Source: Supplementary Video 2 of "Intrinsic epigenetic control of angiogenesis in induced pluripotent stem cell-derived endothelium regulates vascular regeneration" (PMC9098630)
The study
The authors compare endothelial cells derived from human induced pluripotent stem cells (iECs) with human umbilical vein endothelial cells (HUVECs), testing sprouting, metabolism, migration and the response to the growth factor VEGF.

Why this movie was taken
It is the no-gradient condition of a migration assay. iECs from the C1-2 line were seeded in a PDMS microfluidic device and left 15-20 min to adhere. All inlet wells hold endothelial growth medium without VEGF-A; a companion movie has VEGF in the top well. Single panel, unlabelled cells, greyscale transmitted light (looks like phase contrast; not stated). Cells lie in the lower chamber; narrow vertical migration channels, 10 µm wide, 10 µm high and 200 µm long, lead to the top chamber. Imaged every 10 min for 12 h; 73 frames fit this. No printed clock or scale bar; channel length can serve as scale.

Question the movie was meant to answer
How do iECs at the channel entrances behave over time when there is no VEGF gradient?

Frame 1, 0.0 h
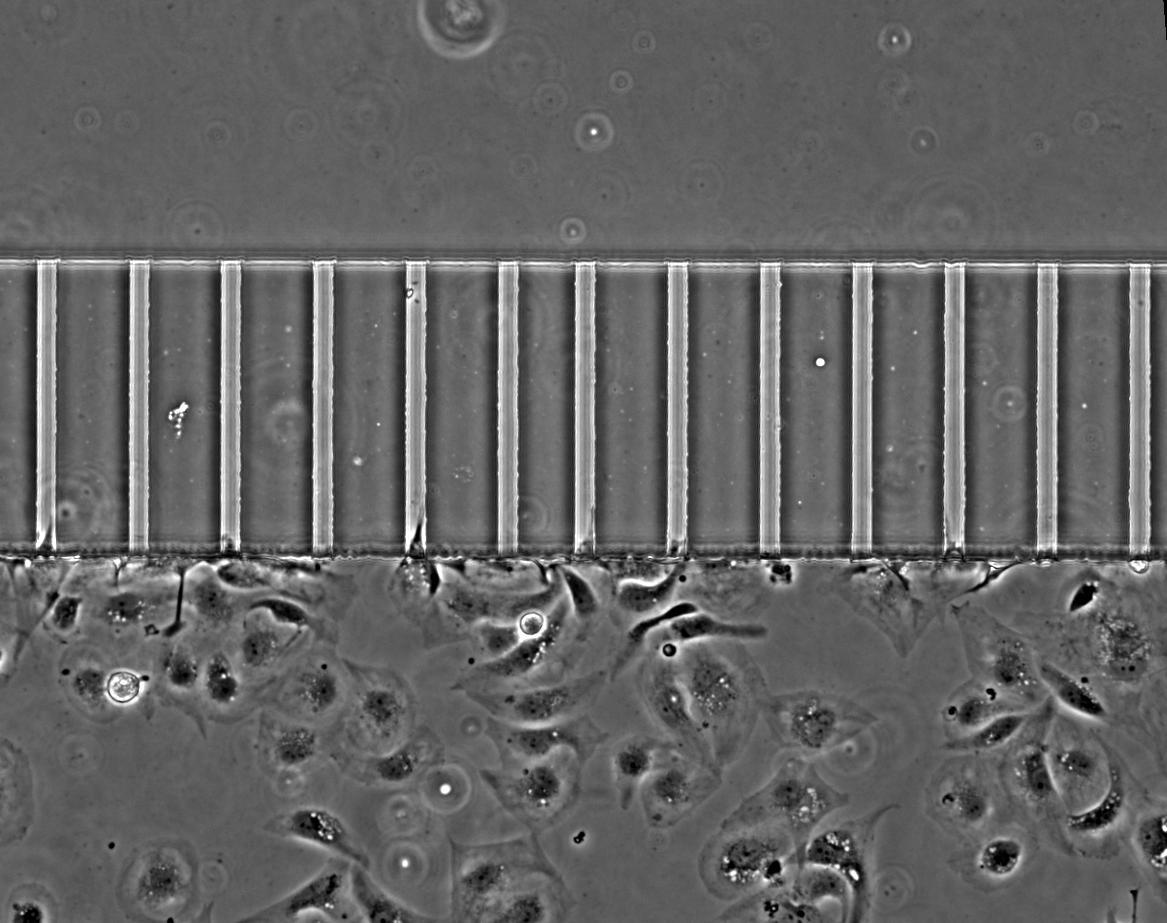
These are endothelial cells made from human iPS cells, of the type that lines vessels and, in the body, sprouts toward VEGF. An endothelial cell migrates by polymerising actin into a lamellipodium at its front, anchoring it through integrin adhesions, and pulling its rear along with actomyosin. VEGF-A acting through VEGFR2 can both stimulate this machinery and, when graded, bias its direction. Here VEGF-A is left out of every well, so the movie asks what the cells do on their own at a 10 µm opening, where contact with the walls can guide them and a cell must squeeze to enter.

The cells are already attached and mostly well spread, with broad thin lamellae around a thicker nuclear region and refractile perinuclear granules, probably vesicles or lipid. That is a lot of spreading for 15-20 min, so filming may have begun somewhat later. They form loose groups with open substrate between them, not a sealed monolayer. A few are rounded and bright-edged, either dividing or poorly attached; one frame cannot say which. Along the barrier, several cells press against the wall, and a few reach short, tapering processes into channel mouths, most clearly in the fifth channel from the left. No cell body is obvious deep in a channel, and the far chamber holds no attached cells. So probing of the entrances has begun without a VEGF gradient, but whether it leads to entry remains open.

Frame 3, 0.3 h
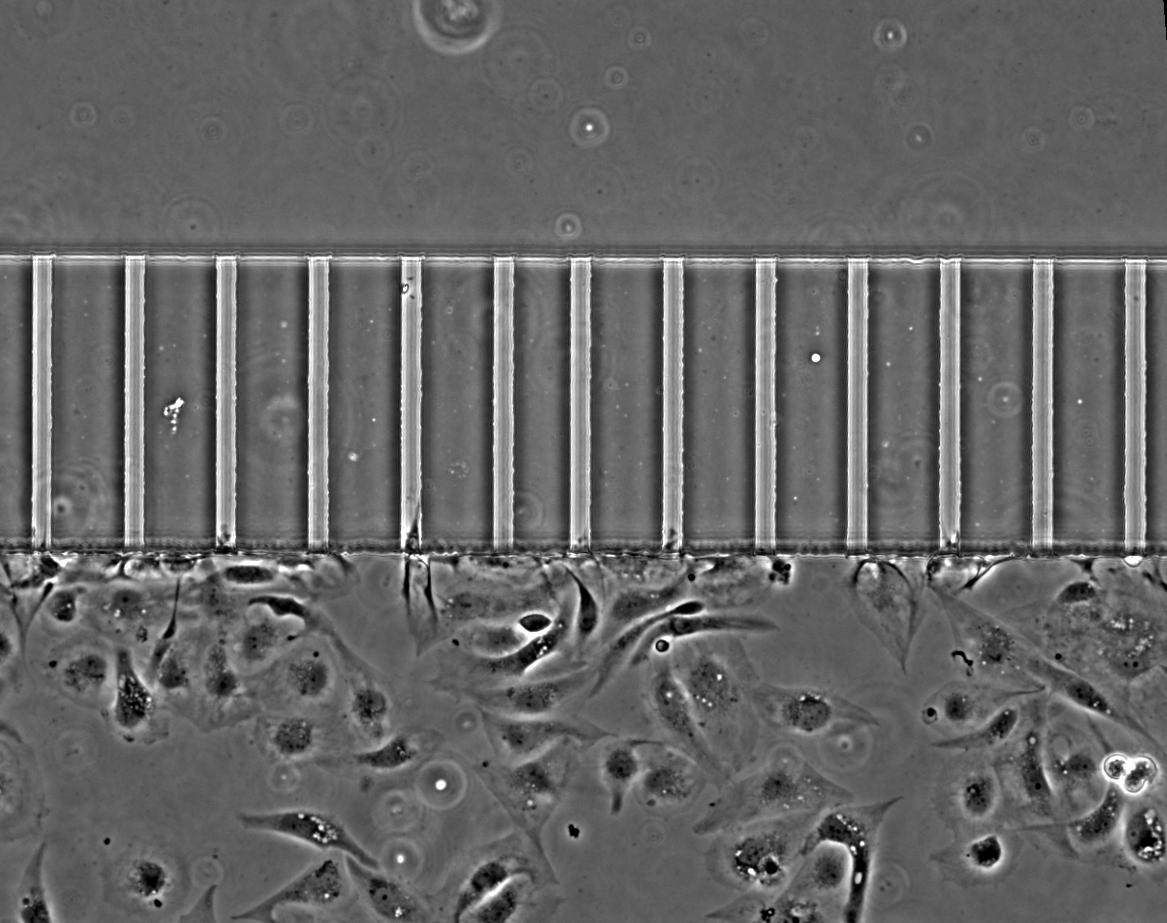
The cells are still settling and spreading while those at the wall test the openings with short-lived protrusions. Two cells that were round and bright-edged, one in the left-hand group and one in the middle, have flattened and darkened within 20 minutes. Neither left an obvious pair of daughters, so late attachment now looks likelier than division: as integrins engage the substrate, actin-driven spreading probably pulls a sphere flat. A rounded cluster that appears within one 10-minute step on top of the right-hand group has probably drifted in and landed, since no rounded precursor was there.

At the entrances, the process in the first channel has withdrawn, and a thin one in the eleventh reached further by 10 minutes and then shortened. The fifth channel's process persists. This looks like cycles of protrusion and retraction, in which a protrusion is kept only if its adhesions hold. No cell body has clearly entered, so this is still exploration rather than migration through the channels.

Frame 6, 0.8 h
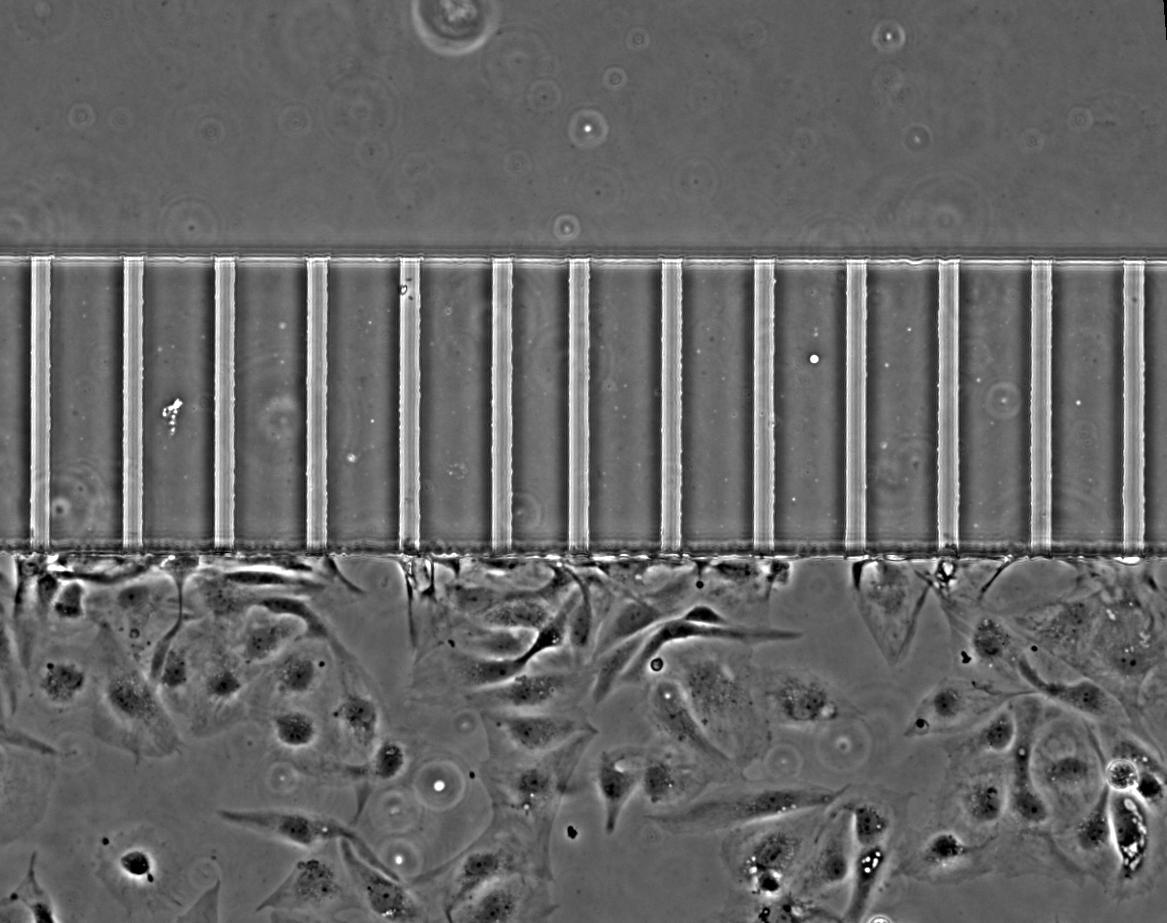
The cells at the wall are giving up their footholds in the channels while those behind them keep spreading and changing shape. The fifth channel's process, the most persistent so far, shortens by 0.5 h and is gone by 0.7 h. The eleventh's process still reaches in at 0.7 h, then pulls back by 0.8 h, leaving a bright, crumpled cell edge at the mouth. Probably their adhesions released and actomyosin drew the protrusions back; lasting at an entrance for half an hour was not commitment to enter.

Motility itself continues without a gradient. In the lower middle, a broad cell narrows into a long spindle, suggesting polarisation along the substrate rather than toward the channels. The rounded cluster on the right shrinks to one sphere, with a darker, flatter cell beside it, so one member may have attached. A rounded cell nearby also spreads, while one at lower left draws in its lamella and becomes compact, perhaps contracting or preparing to divide.

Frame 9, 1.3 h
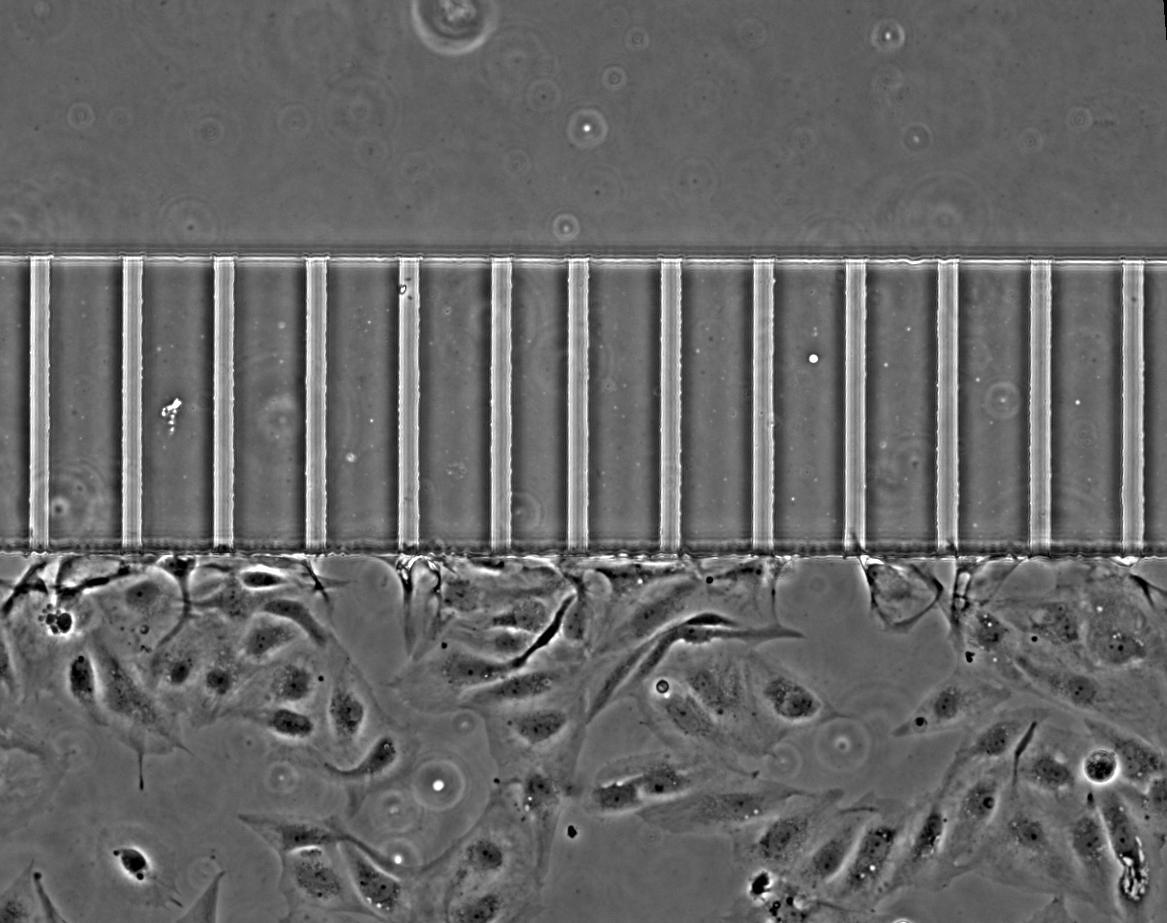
The cells at the wall start probing again after the earlier withdrawals, so losing a foothold did not end their interest in the openings. By 1.2 h thin processes reach into the mouths of the tenth and eleventh channels and are still there at 1.3 h. The triangular cell between these channels meanwhile draws in its pointed end facing the open substrate. Its rear adhesions probably released while its wall-side contacts held, letting actomyosin shorten it toward the barrier. No cell body has entered.

Away from the wall, the right-hand group spreads into closer contact, and one elongated cell there thins to a dark, narrow tail, consistent with rear retraction. The sphere above this group shifts sideways but stays round, so it is probably still weakly attached, though mitotic rounding is possible. The compact lower-left cell becomes more spindle-shaped without dividing. Near the first channel, a dark, lobed, bright-edged body appears only at 1.3 h, perhaps a cell contracting and blebbing; its fate is unclear.

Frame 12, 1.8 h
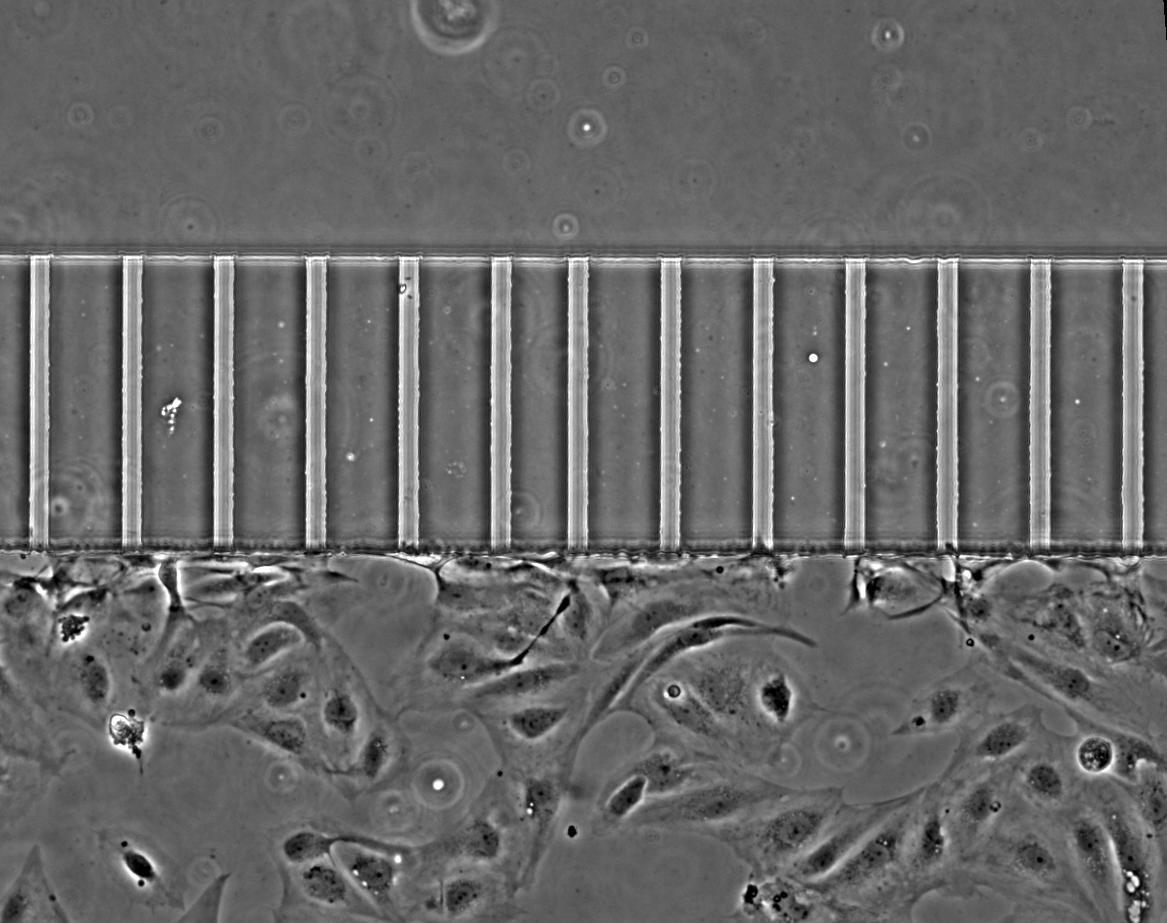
Some cells are now being lost, probably by apoptosis, while their neighbours stay spread. In the left-hand group, a spread cell with a thin tail shortens that tail by 1.7 h, then within 10 minutes collapses into a bright, blebbed body with a strand left behind. In apoptosis, ROCK-driven actomyosin contraction produces such blebs and adhesions are dismantled. The lobed body near the first channel breaks up into a grape-like cluster, so it too was probably dying. Seeding stress or lack of VEGF survival signalling could contribute, but this movie alone cannot tell.

At the fifth channel, long cell processes crumple into bright clumps by 1.5 h and are gone by 1.7 h, leaving open substrate; detachment and death are both possible. The tenth channel's process withdraws, the eleventh's persists at the mouth, and a small one appears at the ninth. Probing therefore continues, but no cell body enters. A compacting cell in the middle group could be heading for division or death.

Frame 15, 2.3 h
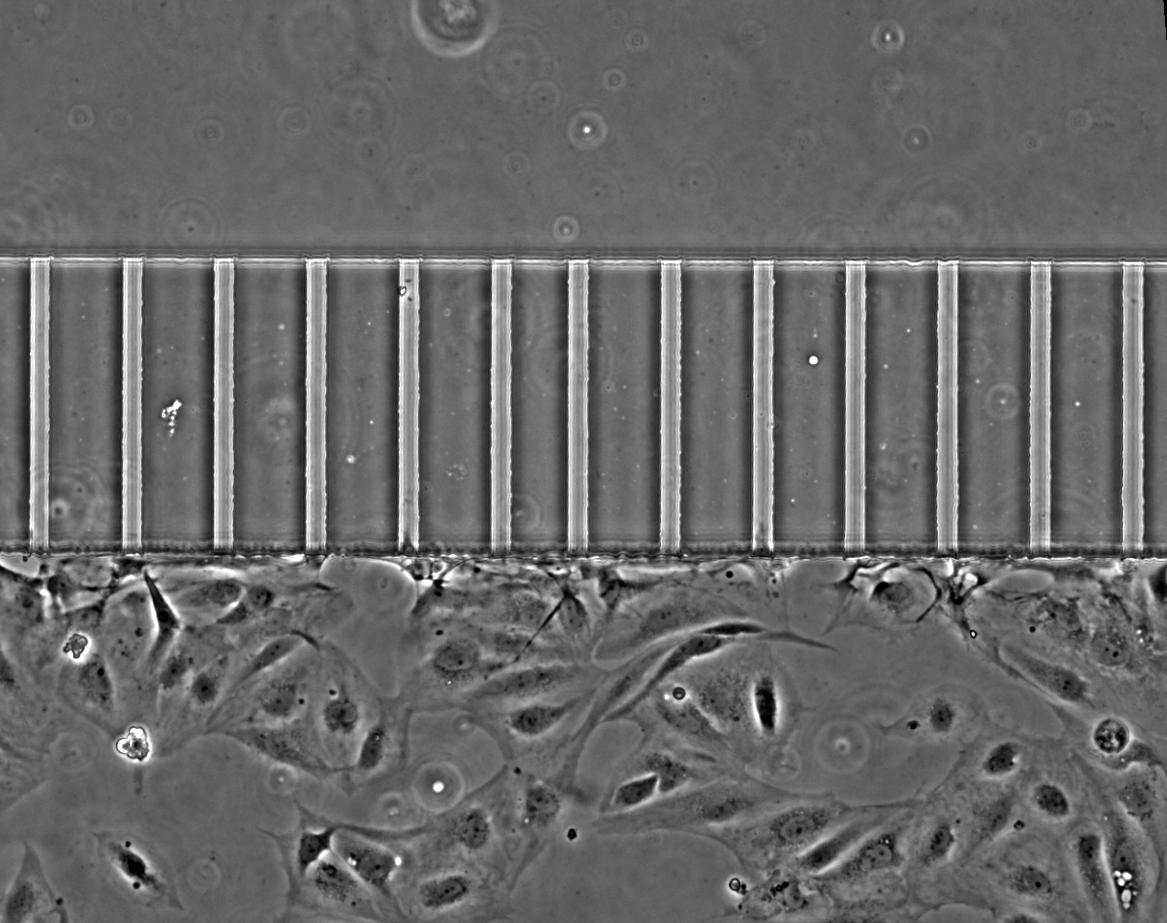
Probing of the openings continues without commitment, while cells behind the wall trade contacts. A short, dark process appears in the fifth channel's mouth by 2.3 h, after cells there had cleared away, and the ninth's small process lengthens to roughly 20 µm. The tenth and eleventh now show mainly crumpled edges outside the mouths. The cell anchored to the wall near the second channel narrows its broad foot to a point and thickens into a dark wedge, probably as wall adhesions release and actomyosin shortens it. A slender process slanting down from the wall near the seventh thins from a thick, dark rod to a thread without shortening, so it still ties the wall to a cell behind; it is probably being stretched as the cytoplasm drains from it. No cell body enters.

The collapsed cell in the left-hand group stays rounded and develops large, clear blebs, and the grape-like body remains fragmented, which strengthens the case for death; neighbouring cells stay spread. The compacting cell in the middle group instead becomes a slim spindle, without blebs or daughters, so neither division nor death is established.

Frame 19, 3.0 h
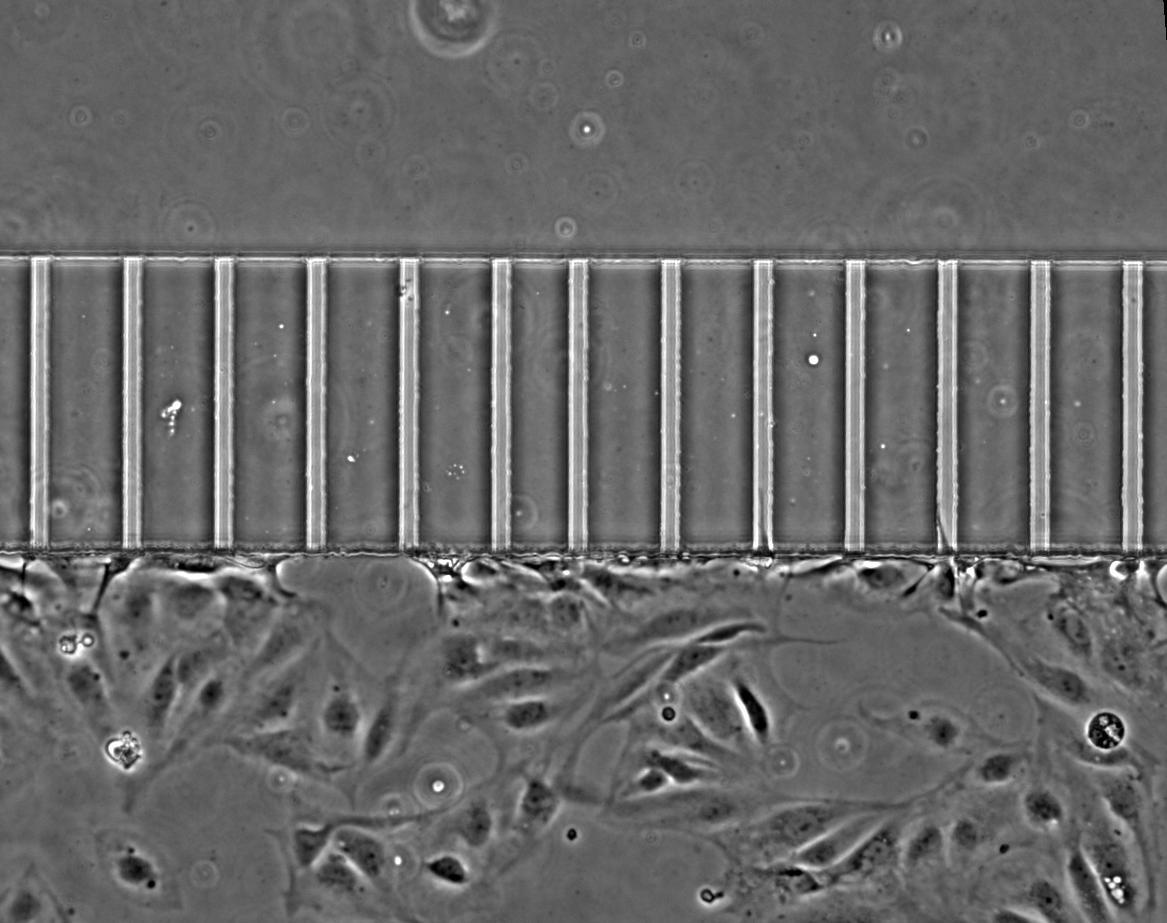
The wall cells now push their longest protrusions yet into the channels, but still do not commit. The ninth's thin process reaches roughly 40 µm and is still there at 3.0 h. The fifth channel's lengthens to roughly 30 µm by 2.7 h, about as far as the one seen there at the start, holds at 2.8 h and is gone by 3.0 h, so extension takes longer than its loss. Actin polymerisation probably carries the tip along the channel wall until weak adhesions give way. The eleventh sends in a similar process by 2.8 h that persists. No cell body follows, so deep probing does not need a VEGF gradient.

The thread near the seventh channel releases its wall end by 2.7 h and recoils by 2.8 h into the cell behind, away from the barrier. The wedge-shaped cell near the second also releases the wall by 2.8 h and settles among its neighbours as a spindle; both fit loss of adhesion under tension. Beside the wedge, the group withdraws along the wall and the bare gap before the fifth channel widens. The compact lower-left cell spreads again without dividing, arguing against mitotic rounding. The two blebbing bodies do not recover, and the sphere on the right holds clear, vacuole-like inclusions, perhaps from stress.

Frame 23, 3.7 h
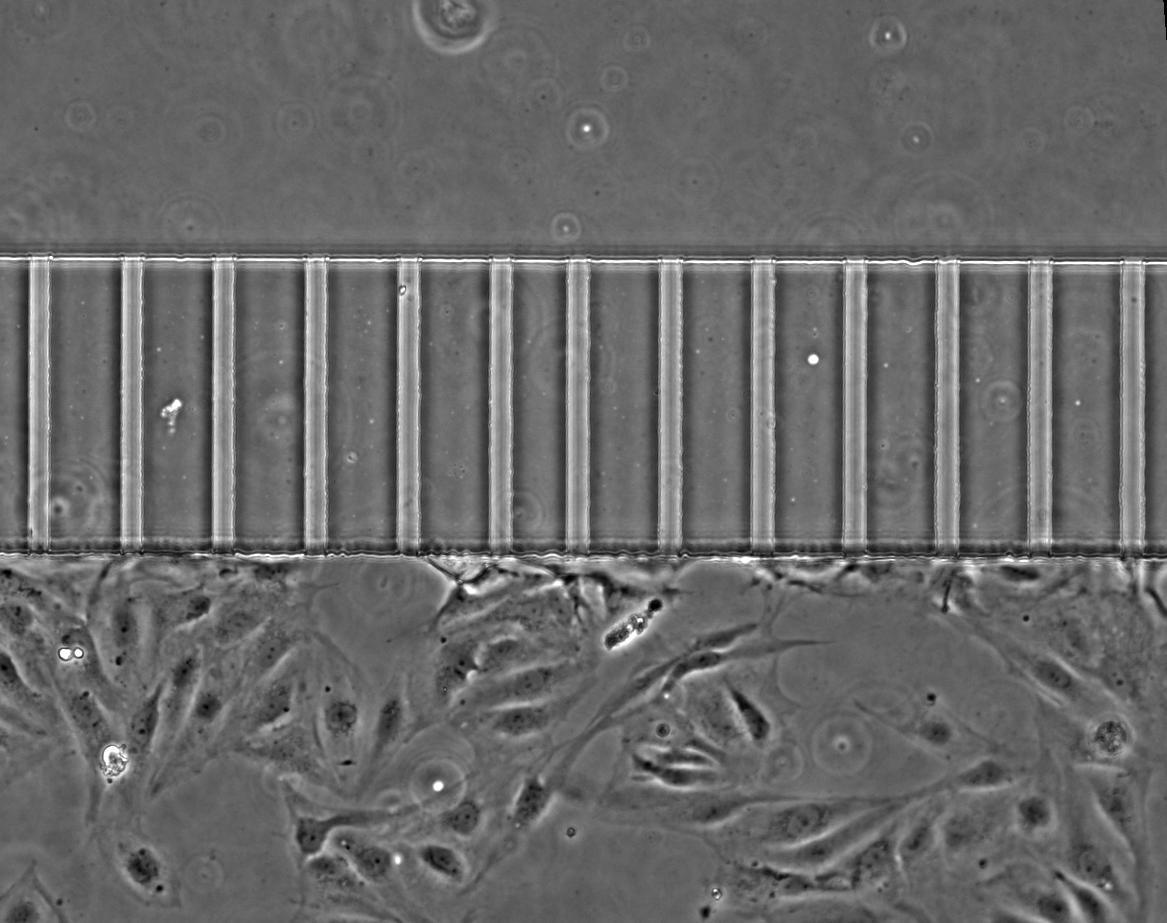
The cells at the wall give up their deep probes again, and the group behind them re-spreads. The ninth channel's process is gone early in this interval. The eleventh's creeps on to roughly 40 µm by 3.5 h, then disappears by 3.7 h, leaving a dark, tapered cell end outside the mouth. Nearly an hour of occupancy therefore still did not bring a cell body in, probably because no adhesion was strong enough to pull the nucleus behind it.

Near the eighth channel, a dark, beaded, elongated body appears within one 10-minute step, by 3.5 h, as bare substrate opens along the wall beside it. A wall cell probably collapsed and tore loose; death is likely but unproven. The lobed body near the first channel is reduced to two spheres, consistent with apoptotic fragmentation.

The left-hand group first pulls back at the bare gap, then flattens and advances to narrow it by 3.7 h, so its earlier withdrawal was reversible. The vacuolated sphere on the right stays round; it looks paler at 3.7 h only because the whole field loses focus, so this is not evidence of lysis or flattening.

